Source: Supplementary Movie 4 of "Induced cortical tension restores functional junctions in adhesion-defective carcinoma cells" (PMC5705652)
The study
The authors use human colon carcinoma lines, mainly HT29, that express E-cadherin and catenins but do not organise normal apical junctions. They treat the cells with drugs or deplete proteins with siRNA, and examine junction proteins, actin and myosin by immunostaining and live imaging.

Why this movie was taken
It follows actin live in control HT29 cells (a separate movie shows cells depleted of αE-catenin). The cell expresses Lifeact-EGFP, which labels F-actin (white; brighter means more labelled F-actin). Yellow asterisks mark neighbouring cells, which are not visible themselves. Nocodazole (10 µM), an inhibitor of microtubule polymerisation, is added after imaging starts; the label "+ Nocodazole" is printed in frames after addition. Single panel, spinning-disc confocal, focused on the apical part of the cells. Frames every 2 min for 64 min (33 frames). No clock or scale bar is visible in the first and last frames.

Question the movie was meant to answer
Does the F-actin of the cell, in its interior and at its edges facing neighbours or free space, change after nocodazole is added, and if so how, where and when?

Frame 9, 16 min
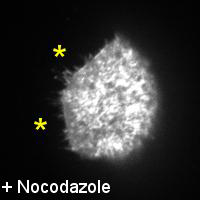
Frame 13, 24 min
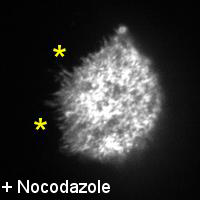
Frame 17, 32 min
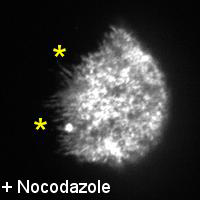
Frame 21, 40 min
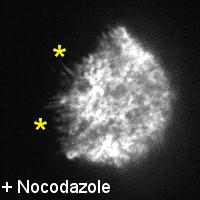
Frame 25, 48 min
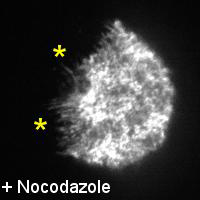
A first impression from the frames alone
Spikes behave in two phases: tips push past the former border, then stop for about 40 min while the cortex retreats. Seen: at 16 min the tips sit near the original corner, although the dense edge has already drawn in. By about 20-22 min they extend slightly beyond the original border, toward the neighbours. After that most tips stay nearly fixed while dense actin recedes behind them, with some shortening or dimming near the corner late on. Inference: pure retraction fibres cannot pass the old border unless the neighbour also gives way, so early growth (filopodia-like) or a neighbour pulling is needed, followed by capture at the tip. Established: in keratinocytes, actin-filled protrusions from apposed cells can interdigitate and carry cadherin puncta at an early stage of junction building. The fringe may therefore be an early adhesion structure under load rather than a sign of simple detachment.

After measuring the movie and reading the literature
Actin spikes pass old border, most then retreat
In the one colon cancer cell filmed, thin actin spikes appear at its contacts with neighbours after nocodazole, end up roughly 1 to 1.5 µm beyond where the border used to be for about 20 minutes, and in most places then draw back; why they pass the old border is untested.

In 1 of 1 control HT29 cell, nocodazole turns a smooth neighbour-facing border into a fringe of actin spikes. The reader claimed that tips push past the old border and then stay fixed for about 40 minutes while dense actin retreats, and read this as early growth or neighbour pulling followed by capture. The tests that would decide the cause (neighbour membranes, cadherin at tips, bleach marks, a z-series) cannot be run on these files. The cause is therefore untested.

What is seen: tips lie at or inside the old border until 12 min, about 5 px outside at 16 min, and 7-9 px (about 1.2-1.6 µm) outside from 26 to 48 min. Overshoot above 4 px occurs at some time in 6 of 6 neighbour-facing sectors, only briefly in one. The dense edge retreats about 4 px by 14 min, before most overshoot.

The 40-minute stop is not general. Pooled tips plateau for about 22 min, then retreat 4 px while the dense edge retreats 6 px. Tips are back from their peak by the end in 5 of 6 sectors; in the lowest corner they hold to 64 min, as the reader said, but there the whole outline moved outward. Two of two discrete tips move out, pause and return.

Several results weigh against a strong reading. The free edge also moves outward on the same sector measure, so flattening or focus may contribute. The fringe pattern keeps only 0.48 correlation over 10 min. Two specks outside the cell move toward it while a bead tip moves outward, so they give no support to neighbour pulling. The αE-catenin-depleted cell keeps a few faint filaments.

I favour tethers anchored at junctions and stretched by contraction, at contacts that themselves move or change shape (about 50%). That rests mainly on the authors' data: protrusions not seen without αE-catenin, and recoil of both ends in 45 cut protrusions. Those data show tension, not why tips pass the border. Slow growth and optical change remain live rivals.

The spikes, their anchoring and their load are already in the source paper, the nearest work I opened. Fig. 6a's close-up appears to show spikes beyond the -2 min edge without comment and stops at 30 min. Supplementary Fig. 6c was read as a legend but not seen as an image. PMC4947187 reports loaded contacts that move in endothelium. What is left is a one-cell time course: overshoot, pause, mostly retreat. It is a modest addition. Two-colour neighbours with an E-cadherin marker and a z-series would settle it.

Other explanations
1. Slow active growth, then capture: about 25%. For: tips beyond the border by 16 min, bead outward 4 px. Against: far slower than typical filopodia (established knowledge); brightening of dim spikes could mimic growth; no test of actin flow.
2. Optical or focal change, including cell flattening: about 20-25%. For: the free edge expands 5-19 px from about 20 min and the same sector measure moves outward there too; background rises from 4 to about 10 counts; no z-series. Against: the upper face and corner retreat at the same time, and overshoot is already present at 16 min, when the free edge has moved only about 3-4 px.
3. Passive substrate-bound retraction fibres: about 5% for the overshooting tips, since these cannot pass a fixed border; individual fibres of this kind are possible.
4. Stage drift: rejected; the sides of the cell move in different directions.

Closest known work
Nearest opened: PMC5705652, the source (passages and Fig. 6): same cell, same spikes, anchoring and tension concluded. Left as new: only the measured tip position over time (overshoot, about 22 min plateau, retreat in 5 of 6 sectors) in one cell.
PMC4947187 (opened, passages): endothelial focal adherens junctions under unbalanced actomyosin pull, carrying vinculin; junctions move as local cytoskeletal geometry differs. Same idea that loaded contacts move; differs in cell type, cadherin and treatment.
PMC9209458 (opened, passages): Drosophila epithelium; small actin protrusions (about 1.1 µm high) at remodelling junctions, large contractility-induced ones without Pak3. Differs in system, shape and loss of E-cadherin.
Not opened, abstract only: PMC5862898 (E-cadherin-dependent membrane tethers in carcinoma clusters); PMC6689027 (force on filopodia tips on matrix). The keratinocyte adhesion-zipper paper recalled by the first reader was not found.

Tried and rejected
Brightness-threshold outlines mix spikes, halo and bulk shape. Single-ridge tracing shows the same trend but jumps between ridges and into the asterisk. Drift correction from the two specks was rejected: they move relative to each other, and the brighter one appears to jump about 12 px at frames 5-6 while the free edge stays put. The lower-corner dense-edge trace in a check (values near 58) caught the printed label and is ignored. The free-edge values of a check probably reflect bulk expansion but are reported as evidence against a purely spike-specific effect.

